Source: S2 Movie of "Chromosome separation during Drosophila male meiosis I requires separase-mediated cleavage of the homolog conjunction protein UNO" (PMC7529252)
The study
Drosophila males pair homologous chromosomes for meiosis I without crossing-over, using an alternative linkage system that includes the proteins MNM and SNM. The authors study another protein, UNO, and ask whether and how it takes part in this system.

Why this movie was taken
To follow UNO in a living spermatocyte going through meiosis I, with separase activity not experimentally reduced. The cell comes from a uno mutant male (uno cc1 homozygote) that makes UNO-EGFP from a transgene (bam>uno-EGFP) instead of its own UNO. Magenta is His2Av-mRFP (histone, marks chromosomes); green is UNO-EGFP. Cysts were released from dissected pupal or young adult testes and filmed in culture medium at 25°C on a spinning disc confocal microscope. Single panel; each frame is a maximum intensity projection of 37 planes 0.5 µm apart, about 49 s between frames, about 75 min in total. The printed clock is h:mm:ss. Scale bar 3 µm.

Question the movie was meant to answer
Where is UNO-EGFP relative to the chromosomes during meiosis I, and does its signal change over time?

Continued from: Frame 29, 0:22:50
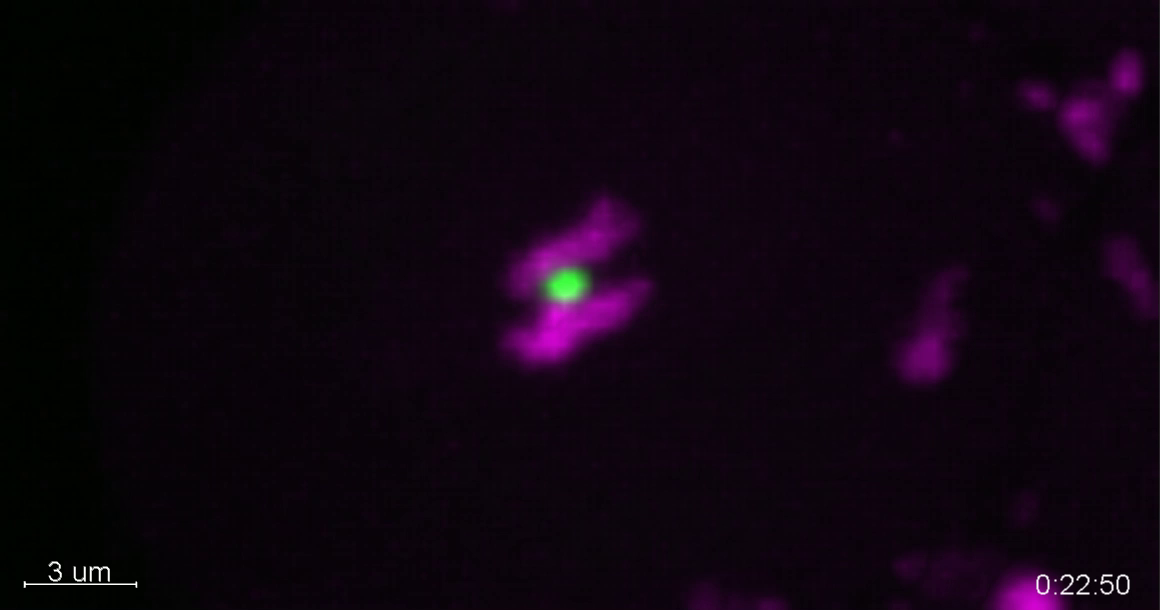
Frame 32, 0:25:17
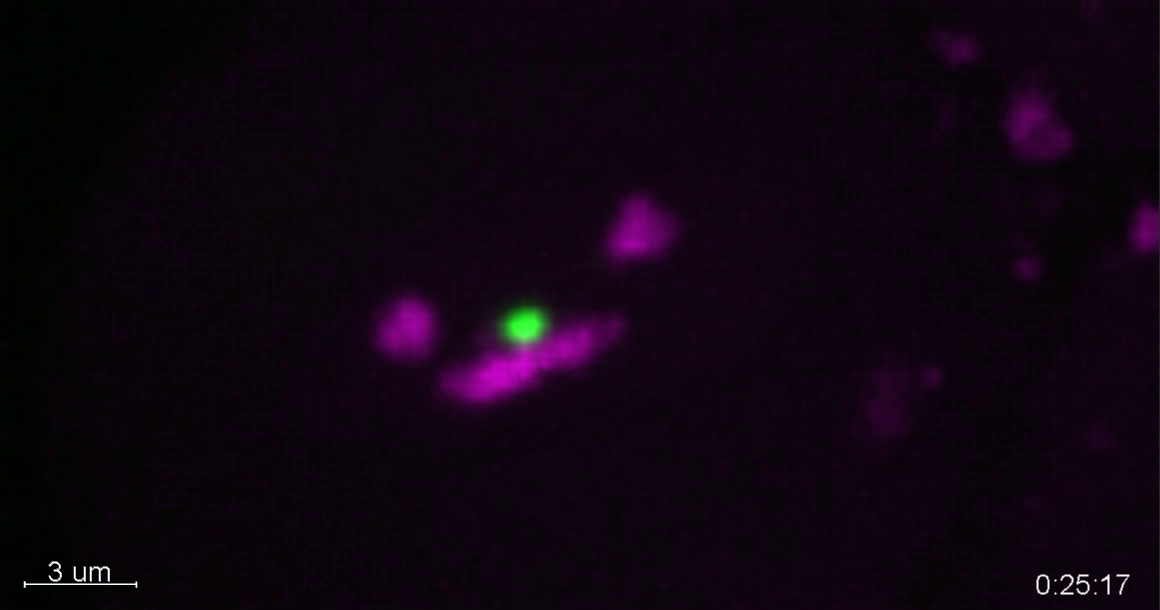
One autosomal bivalent loses its linkage, and its presumed homologs move apart. The upper bivalent's two lobes lose most of their visible bridge within about 50 seconds. Their centre-to-centre distance then grows from about 1.9 to 3.3 to 6.5 µm, parallel to the neighbouring bivalent's axis, as expected if opposing spindle poles pull them once the link fails.

The bivalents do not let go together: the lower chromatin stretches from about 4 to just over 5 µm, with a narrow waist, but stays joined. This could be anaphase I beginning one bivalent at a time. In other spermatocytes, autosomal bivalents carry only small dots of the linker proteins against the large X-Y dot (PMC9767379), so an autosome may have less to remove before it parts. Early failure of linkage incompletely restored by the transgene is an alternative that this interval cannot exclude.

UNO remains one bright body beside the lower bivalent, neither splitting nor clearly fading, so losing this focus was not needed for the upper pair to part. The main UNO body follows neither departing mass, supporting their autosomal identity; only a very faint speck trails inside one of them, perhaps the fourth chromosome or leftover autosomal UNO. The X-Y chromatin probably overlaps the lower bivalent in projection, so X-Y linkage cannot be read directly.

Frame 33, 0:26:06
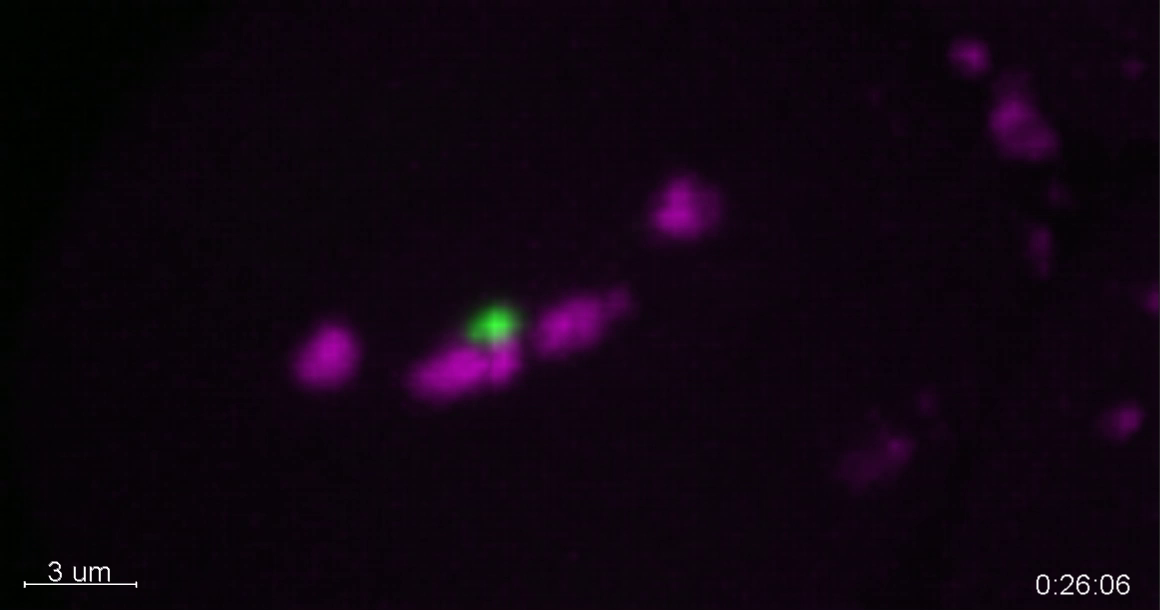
The second major bivalent is now coming apart, so the spermatocyte is in anaphase I. The lower chromatin breaks at its waist within 49 seconds, leaving two masses with centres about 3.4 µm apart along the same axis. The first pair keeps moving poleward, from about 6.5 to 10 µm apart. The second pair follows the first pair's loss of its bridge by about two and a half minutes, which favours one staggered anaphase onset over an isolated early failure of one autosome.

UNO changes at the same time: its body loses a little over a tenth of its signal, the first clear dimming since the bivalents aligned, and stretches along the division axis into an uneven shape. A sudden change favours dispersal or breakdown over gradual bleaching, and fits separase becoming active, but one frame cannot show whether UNO itself is cut.

UNO stays over a small, distinct chromatin block, probably X-Y chromatin, which partly overlaps one departing mass. X-Y separation is not yet resolved.

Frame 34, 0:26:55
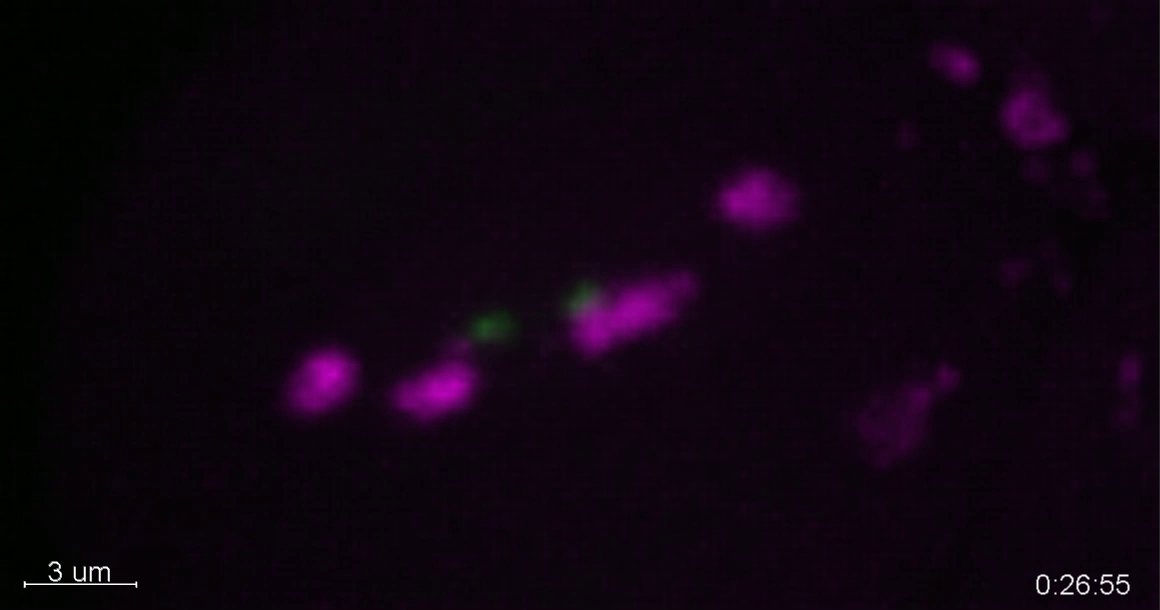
The spermatocyte is in anaphase I, and its UNO body has now split and lost much of its signal as the homologs part. Two dim UNO patches of nearly equal brightness lie about 2.7 µm apart, roughly along the division axis. This is probably X and Y separating, each carrying a similar remnant of UNO, and it is the best evidence so far that UNO spanned or joined both partners. One patch touches a chromatin block at the inner end of a departing autosomal mass; the other has only a faint histone wisp nearby, so the identity of its chromosome is uncertain.

Splitting alone should conserve total UNO, but the two remnants together hold less than half the signal of the focus one frame earlier, while His2Av stays bright. Rapid dispersal or degradation therefore fits better than bleaching. The timing suits separase-triggered release, although cleavage is not shown.

Both autosomal pairs keep separating, from about 10 to 12 µm and 3.4 to 5.7 µm. Their similar speed supports one staggered anaphase rather than failed autosomal linkage.

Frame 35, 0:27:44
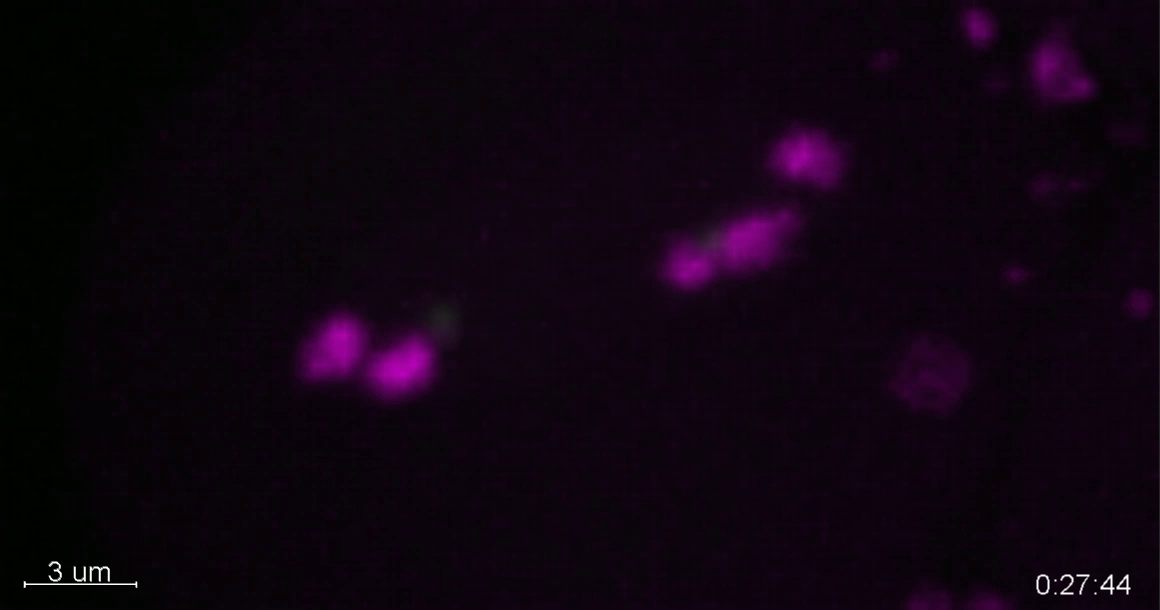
The spermatocyte is in late anaphase I, gathering its homologs into two polar groups while UNO almost disappears. The first autosomal pair slows as it nears the poles (about 12 to 13.3 µm apart). The later pair speeds up to catch it (about 5.7 to 10 µm), which strengthens the case for one staggered anaphase.

The two UNO remnants move from about 2.7 to 7.5 µm apart, each toward a different group, confirming that the split was real and supporting their riding on X and Y as these part. The small chromatin block now stands clear of its neighbouring autosome with a trace of UNO between them, and is probably one sex chromosome. No matching block shows in the other group, only a faint wisp near its UNO remnant; it may overlap an autosome, so sex chromosome segregation is not fully resolved.

Together the remnants drop to about a tenth of the metaphase signal while His2Av stays bright, so most UNO is lost within about two minutes. That fits rapid removal after separase activation, although cleavage and simple release look alike here.

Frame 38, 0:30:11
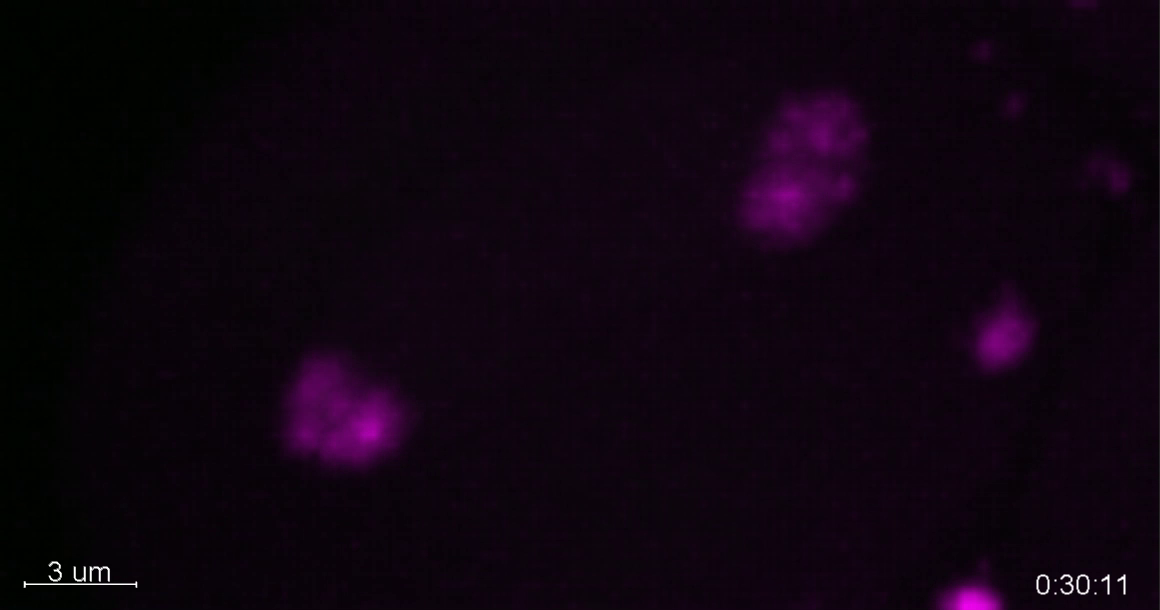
The spermatocyte is finishing anaphase I and entering telophase I: each set of homologs gathers into one mass and begins to decondense. The small chromatin block catches up with its autosome within the first 49 seconds and can no longer be told apart. The two groups' centres reach about 13 µm apart, then separate more slowly, to about 14 µm, as expected when chromosomes have nearly reached the poles. No chromatin lags between the groups, though their exact chromosome content cannot be counted.

Both groups then swell, dim and become mottled, with gaps between brighter clumps. The loosened texture fits histone spreading over a larger volume better than bleaching alone, probably as Cdk1 activity falls and nuclei re-form; new envelopes are not visible.

A last trace of UNO rides with each group, a few percent of the metaphase signal at first. Both traces are still just detectable at 0:29:22 and are lost or at the noise level by the end, so UNO on each presumed sex chromosome decays in parallel. UNO does not reaccumulate on the decondensing chromatin, so its loss outlasts the separation itself. That suits a linker destroyed or dispersed at anaphase, without showing which.

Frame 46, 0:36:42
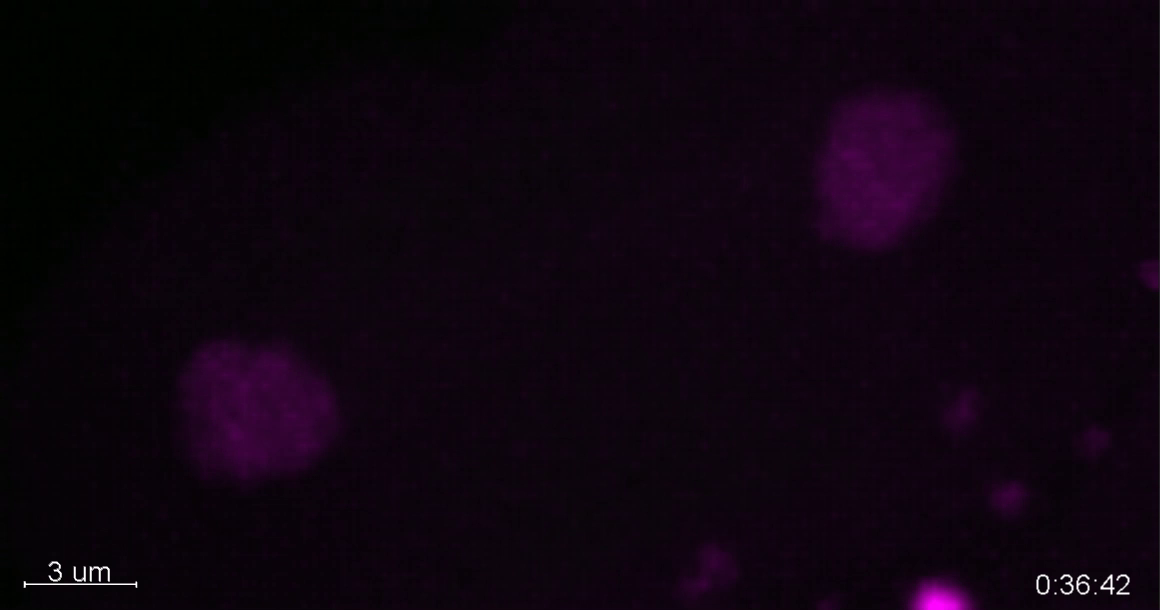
The spermatocyte is in telophase I and re-forming two daughter nuclei. Each homolog set decondenses until separate clumps disappear: patches and gaps persist for the first two to three minutes, then His2Av becomes nearly uniform within a rounded, well-defined outline. One group widens from about 3.2 to 4 µm, and the elongated two-part group fills in to an oval. Dilution in this larger volume explains much of the histone dimming, although bleaching may add to it. The smooth edges suggest new nuclear envelopes, which are unlabelled.

After a near pause, the nuclei move apart faster again, from about 14 to 18 µm at up to 0.8 µm per minute. Spindle elongation and cell lengthening probably drive this second phase of separation. At the very end the cell outline dips by about 1 µm between the nuclei, perhaps the start of a cleavage furrow.

UNO stays undetectable in both nuclei. Its loss therefore lasts through decondensation, with no sign of recovery over several minutes, which fits destruction, or dispersal below detection, better than brief release followed by rebinding.

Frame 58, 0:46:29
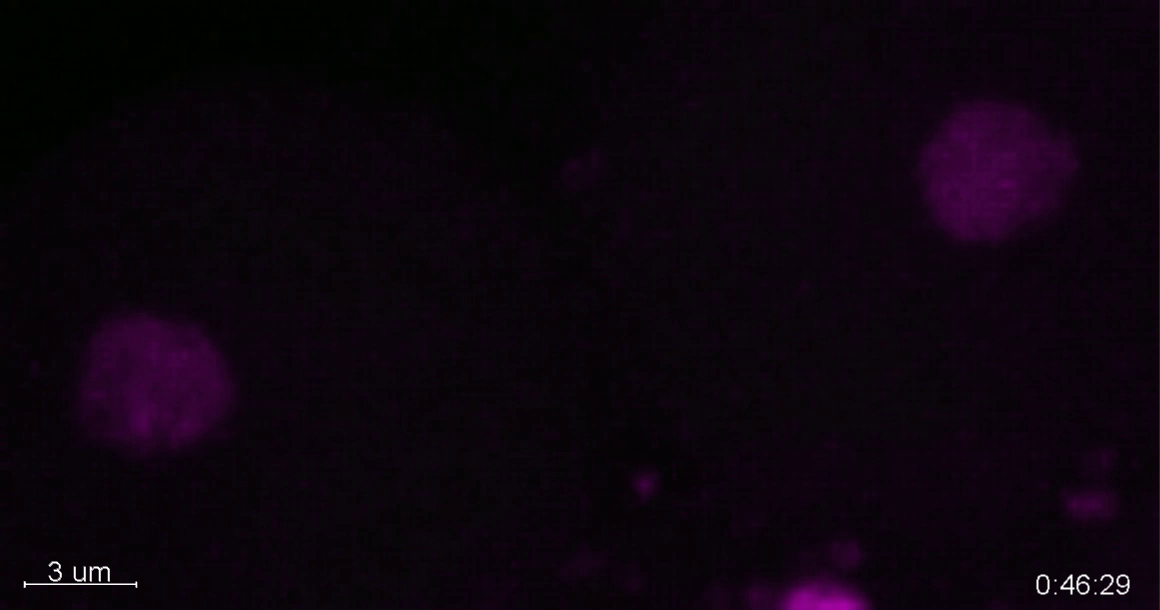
The spermatocyte is dividing its cytoplasm in two, so cytokinesis now follows chromosome separation. The cytoplasm's faint outline, only slightly dented between the nuclei at first, carries a clear notch almost 2 µm deep by about 0:38:20. The notch deepens to nearly 3 µm by 0:41:36 and beyond 4 µm by 0:44:51, until two rounded outlines meet at a dark cleft. This is probably the actomyosin furrow closing in, although the ring is unlabelled and the furrow is clear on only one side. In fly spermatocytes generally, the furrow stops at a ring canal and leaves the daughters connected (PMC8870657); that cannot be judged here.

The daughter nuclei separate steadily from about 18 to 23 µm, roughly 0.5 µm per minute, probably as the central spindle elongates and the daughters round up. The nuclei stay near 4 µm across, the oval one becoming rounder with even His2Av, so most of the decondensation visible here seems to be over.

UNO remains undetectable in both nuclei. About 20 minutes after anaphase began, it has not visibly re-formed a focus on either separated set.

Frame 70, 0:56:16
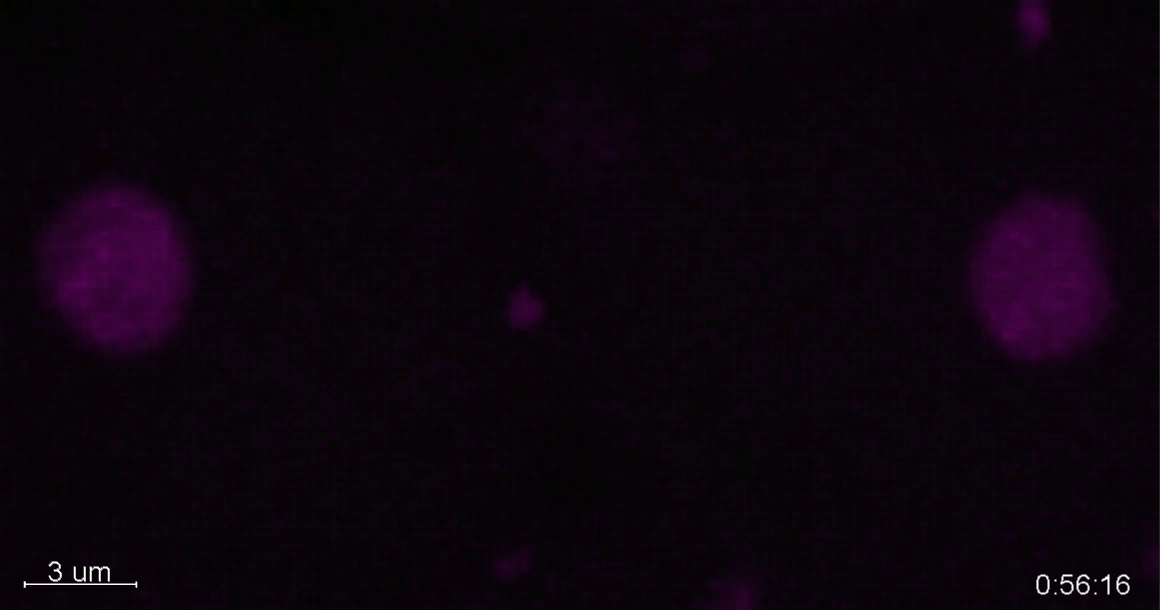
The spermatocyte has finished pushing its daughter nuclei apart and is probably entering interkinesis, the interval before meiosis II. The separation slows from about 23 to nearly 25 µm by 0:51:23 and then holds, as expected once the central spindle stops elongating and the daughters have rounded up. The line joining the nuclei swings by roughly 15° throughout, with both nuclei moving together, so the cell pair is probably turning in the medium.

The nuclei enlarge slightly, from about 4.2 to 4.5 µm along their longer axis, and gain His2Av as they do: their summed signal rises by almost half in one and nearly a fifth in the other. Growth without dimming fits nuclei importing histone from the cytoplasm through working pores, and means bleaching is minor. His2Av stays fine-grained, with only weak brighter patches in one nucleus, so chromosomes have not visibly recondensed for meiosis II. The speck that appears late between the nuclei resembles other drifting particles and is unlikely to be a lagging chromosome.

UNO remains undetectable about 30 minutes after anaphase began. With His2Av rising in the same nuclei, this extends the case for lasting loss of the UNO focus, though dilution below detection remains possible.

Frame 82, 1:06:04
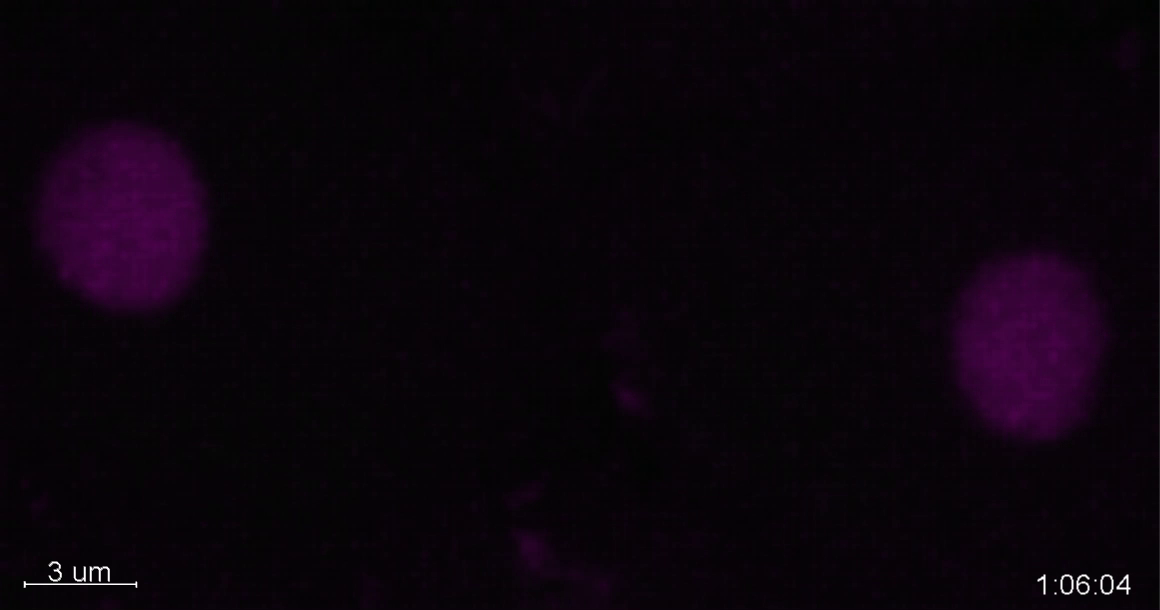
The two daughter nuclei are still in interkinesis and keep growing, probably by importing protein through re-formed envelopes. Their long axes increase gradually from about 4.5 to 5 µm, and both widen. The nucleus that was flattened and slightly indented on one side fills out to a smooth oval, as expected if an intact envelope is expanding. His2Av keeps nearly the same brightness while its summed signal rises by about a quarter to a third, so import keeps pace with growth. It stays fine-grained, and the chromosomes have not visibly recondensed for meiosis II.

The nuclei come slightly closer, from about 24.5 to 23 µm by 1:00:21, then return to about 24 µm, with no renewed elongation, which supports the view that spindle elongation is over. The line joining them turns another 8° or so, fastest in the first three minutes, so tilting of the rotating pair in depth probably explains the small dip.

The speck between them fades from view by about 1:02:48 without joining either nucleus, further weakening a lagging-chromosome reading. UNO remains undetectable 40 minutes after anaphase began, so nuclear growth has not visibly restored its focus.

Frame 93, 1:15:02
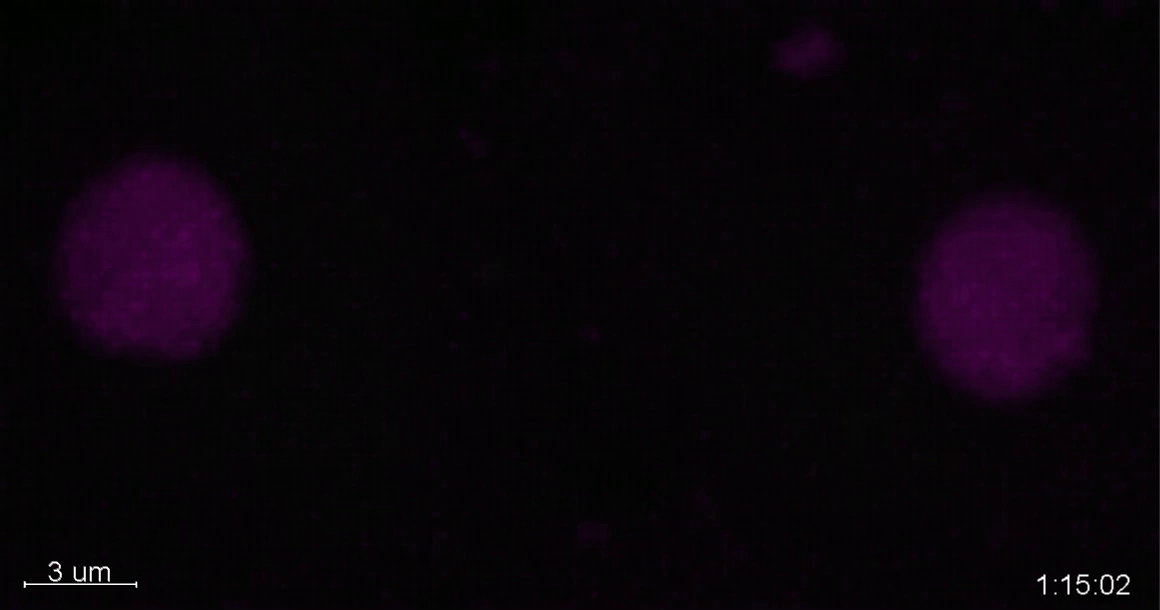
The daughter nuclei are still expanding in interkinesis, probably by continued import through re-formed envelopes. They fill out mainly in width, from about 4.5 by 5.2 to 5.1 by 5.5 µm in one and 4.1 by 5.2 to 4.8 by 5.8 µm in the other. His2Av stays fine-grained and dims by about a tenth while its summed signal still rises slightly, so growth now outpaces histone import; chromosomes have not visibly recondensed for meiosis II.

The nuclei lose their spacing: it shortens from about 24.4 to 22.2 µm by 1:11:46, then settles near 22.8 µm. The line joining them swings meanwhile, so the pair may be tilting in depth, which shortens distance in a projection. Nuclei recentring after the spindle disassembles could also contribute.

UNO remains undetectable nearly 50 minutes after anaphase began. Across the movie, the dominant UNO focus stayed with the presumed X-Y bivalent until anaphase I, split, and almost vanished within about two minutes without visible recovery. Bleaching cannot explain this: in the study's companion movie with separase depleted, the UNO focus persists for more than an hour of exit from meiosis I. This fits a linker removed by separase activity, and later work shows that cutting UNO at an exchanged cleavage site is enough to release homologs (PMC9767379); this cell alone does not show cleavage.

